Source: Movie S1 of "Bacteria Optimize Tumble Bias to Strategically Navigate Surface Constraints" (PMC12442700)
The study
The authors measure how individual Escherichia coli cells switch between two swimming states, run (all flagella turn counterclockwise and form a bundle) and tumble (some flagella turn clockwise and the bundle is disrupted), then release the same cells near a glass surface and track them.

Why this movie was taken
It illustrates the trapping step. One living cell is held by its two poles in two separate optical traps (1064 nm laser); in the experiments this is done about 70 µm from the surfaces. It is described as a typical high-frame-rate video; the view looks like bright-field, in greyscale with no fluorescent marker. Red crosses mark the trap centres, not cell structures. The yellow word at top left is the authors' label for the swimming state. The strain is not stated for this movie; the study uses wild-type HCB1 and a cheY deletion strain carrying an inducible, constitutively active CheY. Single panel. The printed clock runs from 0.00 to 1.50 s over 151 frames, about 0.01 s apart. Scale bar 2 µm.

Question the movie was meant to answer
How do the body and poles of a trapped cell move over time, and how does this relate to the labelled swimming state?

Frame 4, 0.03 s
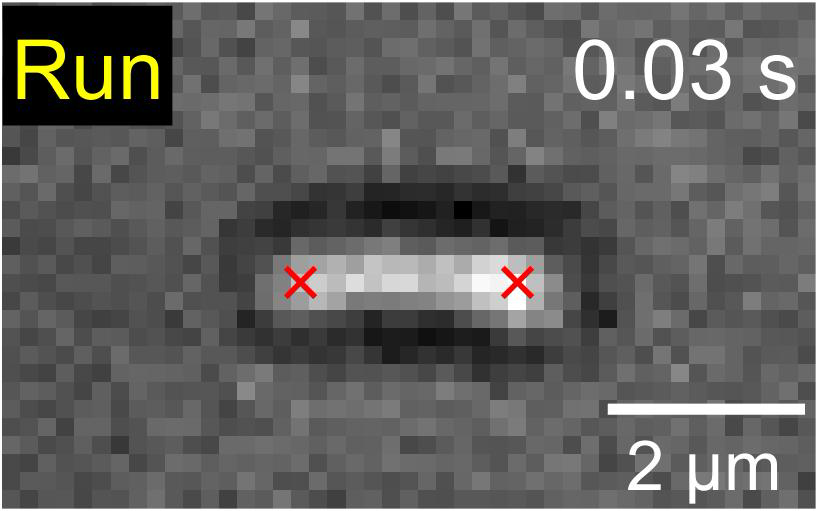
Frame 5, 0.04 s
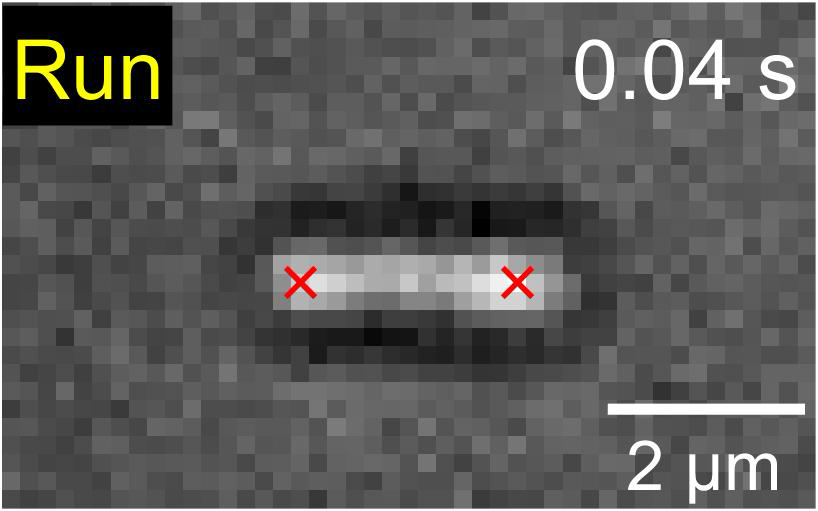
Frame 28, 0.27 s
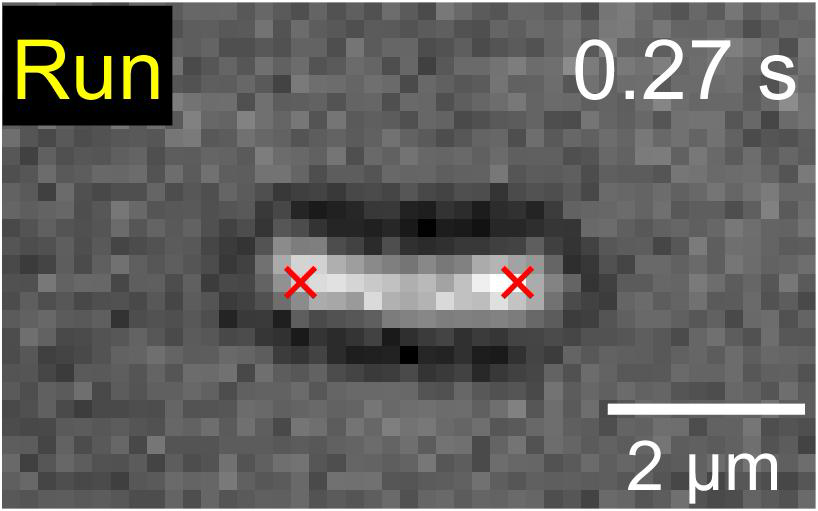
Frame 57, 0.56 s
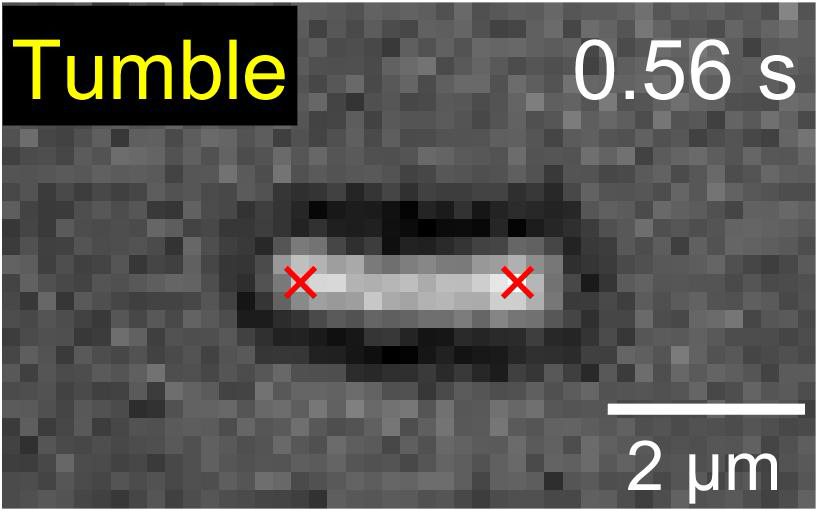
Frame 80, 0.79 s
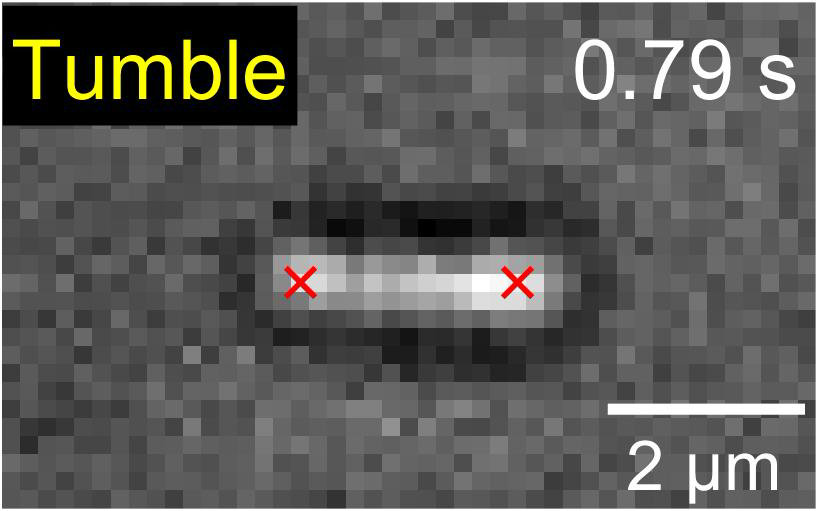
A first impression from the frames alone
Rolling slows in a graded way before the tumble label appears. Seen: half-turns lengthen from about 30 ms near 0.30 s to about 40 ms or more by 0.33-0.44 s. The swing that starts fully bowed at 0.46 s takes until about 0.53 s to reverse, while the label changes only at 0.50 s. Inference: common torque may be lost in steps, as filaments leave the bundle one by one or motors slow, so a two-state label would hide intermediate states. Other explanations are a label assigned from a time window, or ordinary speed variation within a run. There is only one transition.

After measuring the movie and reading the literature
Trapped bacterium slows its roll before tumbling
In one clip of one trapped E. coli cell, body roll falls gradually from about 20 to 9 turns per second before the single "Tumble" label, but the other run in the clip also slows with no tumble seen before the clip ends, so the slowing is not shown to announce a tumble.

Two needed tests could not be run: aligning many run-to-tumble transitions, and watching flagella. This is one cell and one such transition, and the one available control went against a tumble-specific reading.

The trapped cell is slightly bent, so as it rolls its middle bows up and down. At native camera resolution this gives a clean roll signal, about ten times tracking noise. Run 1 starts near 20 Hz; its half-turns of 22-30 ms lengthen to 32, 39, 49, 37 and 57 ms, the last ending as the label turns to "Tumble". Amplitude does not fall, so the body really rolls more slowly. The reader's observation is confirmed in 1 of 1 transition, though with a rebound from 10.2 to 13.5 Hz.

The other run in the clip slows too, from about 23 to 14 Hz, with no tumble label before the clip ends. So 2 of 2 runs slow and 1 of 2 is followed by a labelled tumble. Run 1 went lower, but ordinary variation within a run is sufficient.

The label explains why slowing seems to come early. The authors apply a predefined threshold to wavelet-derived wobble frequency. My wavelet reads 8-10 Hz where the label flips, over five widths, while a simulated abrupt drop still reads 19.5-20 Hz 40 ms earlier, when the movie is already at 10-11 Hz. A threshold near 8-10 Hz is my inference. That a two-state label hides intermediate roll speeds is therefore supported for this cell.

The proposed cause, filaments leaving one by one, is untested. A three-step model fits run 1 best, but it also fits run 2 best, without a labelled tumble, so the fit says nothing about filament loss.

Fig. 1b of the source plots wobble frequency as colour and turns green just before its one plotted run-to-tumble change, unremarked; the other figures show no trap trace. The nearest paper I opened, Mears 2014, shows that trapped cells with one clockwise-waveform flagellum still run 18% of the time, and motors on one cell switch with small lags. Intermediate states are thus expected. What remains new is one time course of roll rate; Darnton 2007 and Min 2009 could not be read.

Recovery after the tumble took about one half-turn (1 of 1). Roll in the tumble had a net run-like sense, with back-steps not excluded. Overall: real, well measured, largely expected, and not shown to be a tumble precursor.

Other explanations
(a) Stepwise filament loss (reader's idea), about 20%. For: a three-step phase model fits run 1 best, BIC -211.6, versus two steps -203.4, ramp plus step -199.7, ramp -191.6, one step -171.5. Against: the control came out against it. In run 2, with no labelled tumble, the same order appears (three steps -237.3, two -228.6, ramp -221.2, one step -169.6), so the preference for steps is non-specific. Flagella are not visible. (b) Ordinary within-run speed variation that happened to precede a tumble, about 50%. For: run 2. Against: run 1 goes lower (8.7 versus 14 Hz) and leads into the tumble; clip end hides what followed run 2. (c) All motors or the whole bundle slowing together before any filament leaves, about 20%; not separable here. Remaining 10%: other causes. (a)-(c) are causes of the slowing; (d)-(f) would deny it. (d) Wavelet or label lag alone, under 5%. (e) Drift, focus, tracking noise, under 5%: noise 0.04 px versus bow s.d. 0.40 px. (f) Frame-rate aliasing, under 5%: the apparent roll sense is the same in runs and tumble, and Fig. 1b trap signals show run wobble on a colour scale topping out below about 20 Hz; not tested on faster data.

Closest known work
Nearest opened: PMC3917375 (Mears 2014). Same dual-trap assay with labelled flagella; roll about 10 Hz in runs; cells with one curly-1 flagellum still run 18% of the time, so partial switching coexists with a run call. What is left as new: a roll-rate time course into one tumble; no such aligned curve in the passages read. PMC10739816 (opened): same wavelet and threshold method, about 10 Hz runs versus under 1 Hz tumbles; two-state. PMC7696710 (opened): two motors on one cell switch with small lags; measured on motors, not body roll. PMC8291660 (opened): models unbundling of one filament by gradual kink propagation. PMC12173490 (opened): simulation, bundle persists when one filament leaves. PMC3747275 (abstract only): torque mismatch gives phase lag, slippage, then unbundling. Not available: Darnton 2007 (PMC1855780) and an id I recalled as Min 2009, the likeliest places for earlier description.

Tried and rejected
Rejected as causes of the slowing: tracking noise, fading amplitude, zero-line bias, duplicated frames, wavelet smearing. Step-versus-ramp test: run 2 control shows it cannot identify filament loss. Roll sense in the tumble: the earlier correlation (0.85) assumed a phase that only advances, so I repeated it without that assumption in the tumble, using a predictor trained on the runs: net 1.6 turns in the run sense, but only 77% of steps go that way (100% in both runs) and the largest back-step is 1.46 rad. No sustained reversal is seen; brief back-steps are not excluded, and may be predictor noise. Other movies unusable.

